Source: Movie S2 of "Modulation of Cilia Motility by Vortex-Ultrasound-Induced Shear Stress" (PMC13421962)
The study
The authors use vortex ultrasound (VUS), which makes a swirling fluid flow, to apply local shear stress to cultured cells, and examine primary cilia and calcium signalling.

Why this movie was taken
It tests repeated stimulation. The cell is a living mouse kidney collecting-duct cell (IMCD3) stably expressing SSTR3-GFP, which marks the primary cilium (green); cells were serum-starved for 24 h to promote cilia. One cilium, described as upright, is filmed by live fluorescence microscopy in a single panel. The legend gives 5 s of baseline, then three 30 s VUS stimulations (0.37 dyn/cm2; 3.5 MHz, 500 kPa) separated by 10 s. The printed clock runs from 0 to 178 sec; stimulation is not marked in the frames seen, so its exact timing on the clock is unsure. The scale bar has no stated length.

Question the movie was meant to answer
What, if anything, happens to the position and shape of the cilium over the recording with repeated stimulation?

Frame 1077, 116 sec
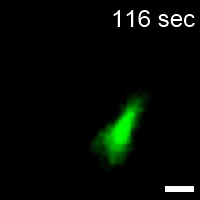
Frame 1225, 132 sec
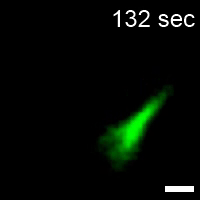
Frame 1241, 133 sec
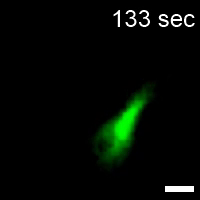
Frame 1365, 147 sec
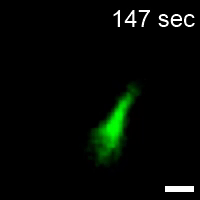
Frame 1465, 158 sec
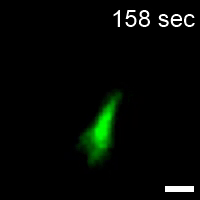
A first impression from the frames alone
The lean clears quickly after the first VUS but lingers for more than a minute after the third. Seen in frames: after the first stimulation the cilium goes from about 30° to its starting lean between clock 35 and 42 s. In the second pause it deepens its lean and reaches only near vertical. After the third it is still about 20° over at 178 s, and my summary puts near-upright only at about 202 s. Inference: repeated shear may leave the basal anchorage or proximal axoneme in a yielded state that recovers slowly, a history-dependent (viscoelastic or plastic) response. A cilium with mechanical memory would report past flow as well as present flow. Caveats: one cilium, no unstimulated control of this length, only 5 s of baseline, and cell or stage drift is not excluded.

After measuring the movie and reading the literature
Slow lean recovery also follows one pulse
One kidney-cell cilium clears its tilt in seconds after a first ultrasound pulse but takes over a minute after a third, yet two other single-pulse records also stay tilted, so the film does not show that repetition slows recovery.

The decisive test, recovery time against pulse number in many cilia with sham controls, cannot be run on these files. One cilium received three pulses, so each recovery is a single event.

What is seen matches the first reader. Labels mark VUS at about 5-35.5, 45-75 and 85-115.5 s. After pulse 1 the cilium swings from 29 degrees to upright in about 5 s and regains nearly full projected length. After pulse 3 it averages 27 degrees at 145-155 s, is about 21 at 178 s and first falls below 5 at about 200 s. Three brightness cut-offs agree.

The proposed meaning, a base that yields with repetition, is not supported. After the third pulse the cilium leans further, to 39 degrees 18 s after switch-off, and later rebounds; a passive yielded hinge should not do that unloaded. Lingering also occurs after one pulse. In Movie S1 the lean never comes within 7.8 degrees of baseline between switch-off and the end at 60 s, and the cilium in Figure 2C leans more and more from 40 to 140 s. Of three first-pulse episodes, then, two linger and one clears. The one that clears counts against any simple rule, and the two that linger may not be independent cells.

The cause is untested. I favour slow wandering of the cilium, but several measurements go against it or weaken it. The base hardly moves in S1 while the lean persists, and moves only 8 px between 115 and 155 s in S2, so base travel is not required; base steps and lean changes are uncorrelated overall. The static cilium in Figure 2C barely moves. The fall after pulse 1 is steep and starts close to switch-off. A stationary model of the earlier wandering never gives the long excursion, though looser models do. A slow response to flow that does not depend on pulse number is nearly as likely; Figure 1E even shows slightly negative bead-measured shear after VUS ends. Foreshortening to about half length means the angles after pulses 1 and 3 are not seen under equal conditions.

For readers of the paper: the text cites Video S1 for rapid return, but that film shows none by 60 s. The text also places peak deflection at 110 s after onset of a 30 s stimulus.

Incomplete recovery and history dependence after flow are in print (Nguyen et al.), with stiffening rather than softening. Nothing firmly new remains.

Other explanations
1. Flow-triggered slow response that does not depend on pulse number (cytoskeleton, or weak after-flow), about 0.3. For: S1 and Fig. 2C both end leaning right, late; the paper puts peak deflection at 110 s after VUS onset; Fig. 1E shows bead-measured shear slightly below zero, by eye about a tenth of the pulse value, for some 20 s after VUS ends, so flow is not proven to be exactly nil. Against: 2 of 3 first-pulse episodes only; that flow was measured in beads, not here.

2. Mechanical memory from repetition, about 0.08. For: clears in about 5 s after pulse 1 and about 85 s after pulse 3, n = 1 each; history dependence is published. Against: lean rises for 18 s after switch-off; single-pulse records linger too; the published change is stiffening with less deflection.

3. Changed view: foreshortening to about half length makes in-plane angles after pulses 1 and 3 not comparable; contributes, cannot be separated with one focal plane. Stage or cell translation: after pulse 3 lean and base x fall together (level r = 0.93, shared trend; changes r = 0.50, n = 17 blocks), so a common cause of the late recovery is possible.

4. Fading or threshold artefact, below 0.03: three relative thresholds agree.

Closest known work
Nearest: PMC4736039 (opened, passages read; Nguyen et al. 2015). Same: cilia deflected by flow 'often did not recover to their original positions after flow had ceased' (citing Downs et al. 2014), with a 3.9 degree change in protrusion angle and history dependence across two bouts. Differs: steady 2 or 10 min flow, n = 6, and stiffening with LESS deflection on the second bout. Left as new: only a suggestion, from one cilium, that ultrasound pulses seconds apart slow recovery; not established.

PMC7105448 (opened, passages read): actomyosin-driven basal body motion moves the cilium, citing Battle et al. 2015; much smaller motion, optical trap.

PMC8552149 (opened, passages read): modelling review; nothing on recovery after repeated pulses in those passages.

PMC3555858 (opening only): bending, rigid rotation and hinged shapes under flow. Downs 2014 and Battle 2015 were not opened.

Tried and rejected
Fading or threshold artefact: rejected. Exponential recovery after pulse 3: not fitted, as lean rises after switch-off and rebounds. Random-process nulls: depend on the model (0 of 4,000; 19%; 74%), so no significance claimed. Base translation as the cause of lingering: weakened by S1 and by 115-155 s in S2. On/off difference in angular change: not significant (p = 0.19). Splicing: large frame jumps only where the VUS label switches. Cell motion against stage drift: not separable, no fixed mark visible.

